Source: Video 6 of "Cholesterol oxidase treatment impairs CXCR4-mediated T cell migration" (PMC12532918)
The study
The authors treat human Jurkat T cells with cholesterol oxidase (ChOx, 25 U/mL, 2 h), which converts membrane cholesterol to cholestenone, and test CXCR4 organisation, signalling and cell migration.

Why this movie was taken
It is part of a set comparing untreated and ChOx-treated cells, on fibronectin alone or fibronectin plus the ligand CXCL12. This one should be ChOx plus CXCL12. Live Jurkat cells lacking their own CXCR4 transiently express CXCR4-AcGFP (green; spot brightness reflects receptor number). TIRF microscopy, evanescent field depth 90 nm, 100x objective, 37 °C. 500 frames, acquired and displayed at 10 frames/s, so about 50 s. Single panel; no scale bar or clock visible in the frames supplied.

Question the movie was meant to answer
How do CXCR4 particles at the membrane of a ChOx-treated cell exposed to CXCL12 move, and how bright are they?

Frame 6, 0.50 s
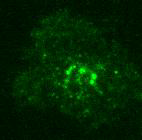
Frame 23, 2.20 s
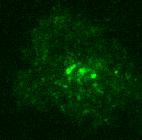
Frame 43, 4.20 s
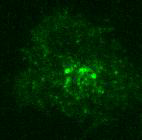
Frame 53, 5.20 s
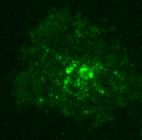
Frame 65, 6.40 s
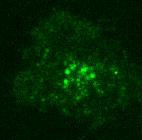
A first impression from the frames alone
A receptor spot sits at the far end of the early tubule-like streak and is seen there repeatedly for about 14 s after the parent body has gone. Seen: a streak leads from the lower body of the pair at 0.5-1.4 s, and that body is gone by 2.2 s. A compact spot appears near the streak's far end at 2.8-5.7 s and at almost the same site at 7.1, 8.4-8.5, 10.0, 11.4, 12.8 and 15.6 s. It is not obvious at 0.0 s. The notes treat the lost body and the confined spots as separate stories. Inference: the body may have passed receptor along a tubule or track to a docking or delivery site near the membrane, where part of it stayed. A confined particle would then originate from an internal compartment, not from surface clustering. Alternatives are a pre-existing surface site that the streak happened to point at, or successive particles visiting a trap.

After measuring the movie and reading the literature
Spot was there before the streak
In one cell, a small receptor spot lies at the outer end of a faint line beside a bright receptor-filled body, but spot and line are both there when the movie starts, and although the spot brightens a little when the body fades, nothing is seen moving out to it.

What the claim would need comes first. Delivery needs the spot to be absent or dimmer before the streak, signal moving outward, and a marker of compartment or surface exposure. The first test came out mostly against it, the second found nothing bright, and the third cannot be run.

The first reader saw a streak leave a bright CXCR4 body, then a spot at its far end after the body had gone. The geometry is right: a line runs from the body to a compact spot, the body fades between about frames 16 and 24, and the spot stays in place to about frame 160.

The order is wrong. The spot is above background in 5 of 5 first frames, which 0.8% of background pixels manage. Its contrast in frames 1-2 equals that in frames 6-15. The line is there in frames 1-2 and still at 21 in frames 101-156, long after the body has gone. Spot visits are not repeated either: the longest gap is one frame.

One result favours the reader. After the fade the spot brightens by 12%, 21% or 34% depending on aperture, with p 0.12, 0.015 and 0.013. The site and time were chosen in advance because they looked interesting, and other persistent spots change as much. The gain is about 5-6% of what the body lost, so at most a small fraction could have moved there. The motion filter finds 11 of 11 injected movers of 35 gray at 1 pixel per frame, but 1 of 11 at 15 gray; faint or fast transport would escape. No real early outward score exceeds the later inward noise.

Across four single-particle movies I counted seven abrupt body fades, six here and one in MOESM7. Only this one has a separate outer spot on a ridge that gains. Bright central bodies occur in MOESM7 and not in the two movies without ligand, with one cell each, too few to credit ligand.

The likely account is a static receptor-rich structure beside a body that independently left the evanescent field. That it is an internal compartment is inference; an immobile surface cluster on a chance line remains possible. The paper reports pooled mobility and brightness only. The nearest work I opened shows receptor vesicles fusing in Jurkat cells by TIRF. What is left here is one stable spot on one stable line, without a demonstrated function.

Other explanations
1. Delivery from body along the line (the first reader's idea), about 15%. For: alignment; brightening after the fade (p 0.12-0.013); slightly higher outward than inward scores in f1-60 and a small +1 lag excess. Against: spot and line in 5 of 5 first frames, gain about 5-6% of the loss, no bright mover, 0 similar events among the 6 other body fades. Faint or fast transport, and transfer before frame 1, cannot be excluded.
2. Immobile surface CXCR4 cluster or clathrin site that lies on the line, about 15%. For: the paper scores about 19% of particles immobile in ChOx + CXCL12; the spot is fixed and later fades; 28 persistent spots pass the stricter cut in this cell. Against: spot and line merge in averages.
3. Successive particles visiting a trap, about 4%. Against: longest gap in f1-156 is one frame. Signal returning around f385-440 lies about 3 px lower.
4. Membrane fold or retraction fibre, about 4%. For: static line. Against: it sits in the centre of the footprint beside the bodies; not excluded.
5. Compression artefact, very unlikely: line and spot recur in independent windows.

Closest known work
Nearest: PMC6763463 (opened): TIRF of TCRzeta-GFP vesicles, many with Rab11a, fusing at the membrane of Jurkat cells. Same cell type and imaging; different receptor, and fusion events were identified. It also says the confined T-cell cytoplasm disfavours endocytic tubules.
PMC12532918 (opened): immobile CXCR4 after CXCL12, pooled.
PMC9315926 (opened): same lab and method; CXCL12 raises the immobile fraction from about 17 to 30%; no tubule or body in the passages returned.
PMC8353527 (opened): GFP-Rab11 tubules, usually short-lived; 1.8% of those over 2 µm last over 100 s. Here a line lasts at least 15 s, unmarked.
PMC4217495 (opened): persistent exocytic events and hot-spots in neurons with SEP-tagged receptors; resembles the proposed docking site, but no onset or pH-sensitive tag here.
PMC11383527, PMC13167113, PMC4065074 (search results only): CXCR4 nanoclusters and intracellular CXCR4.
Left as new: one static spot-and-line with no demonstrated function, which adds nothing firm.

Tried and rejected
Frame-by-frame views of f1-60; kymograph; outward/inward matched filter with a sensitivity grid of injected movers; lagged correlation; mass balance; three apertures with block permutation and step-time comparison (these weakened my first statement that the gain was ordinary); comparison with 28 persistent spots; null rate for early detection; late re-use of the site (about 3 px off); automated body-fade search in all four SPT movies. Not possible here: organelle or pH-sensitive markers, depth, an independent repeat of the cell.

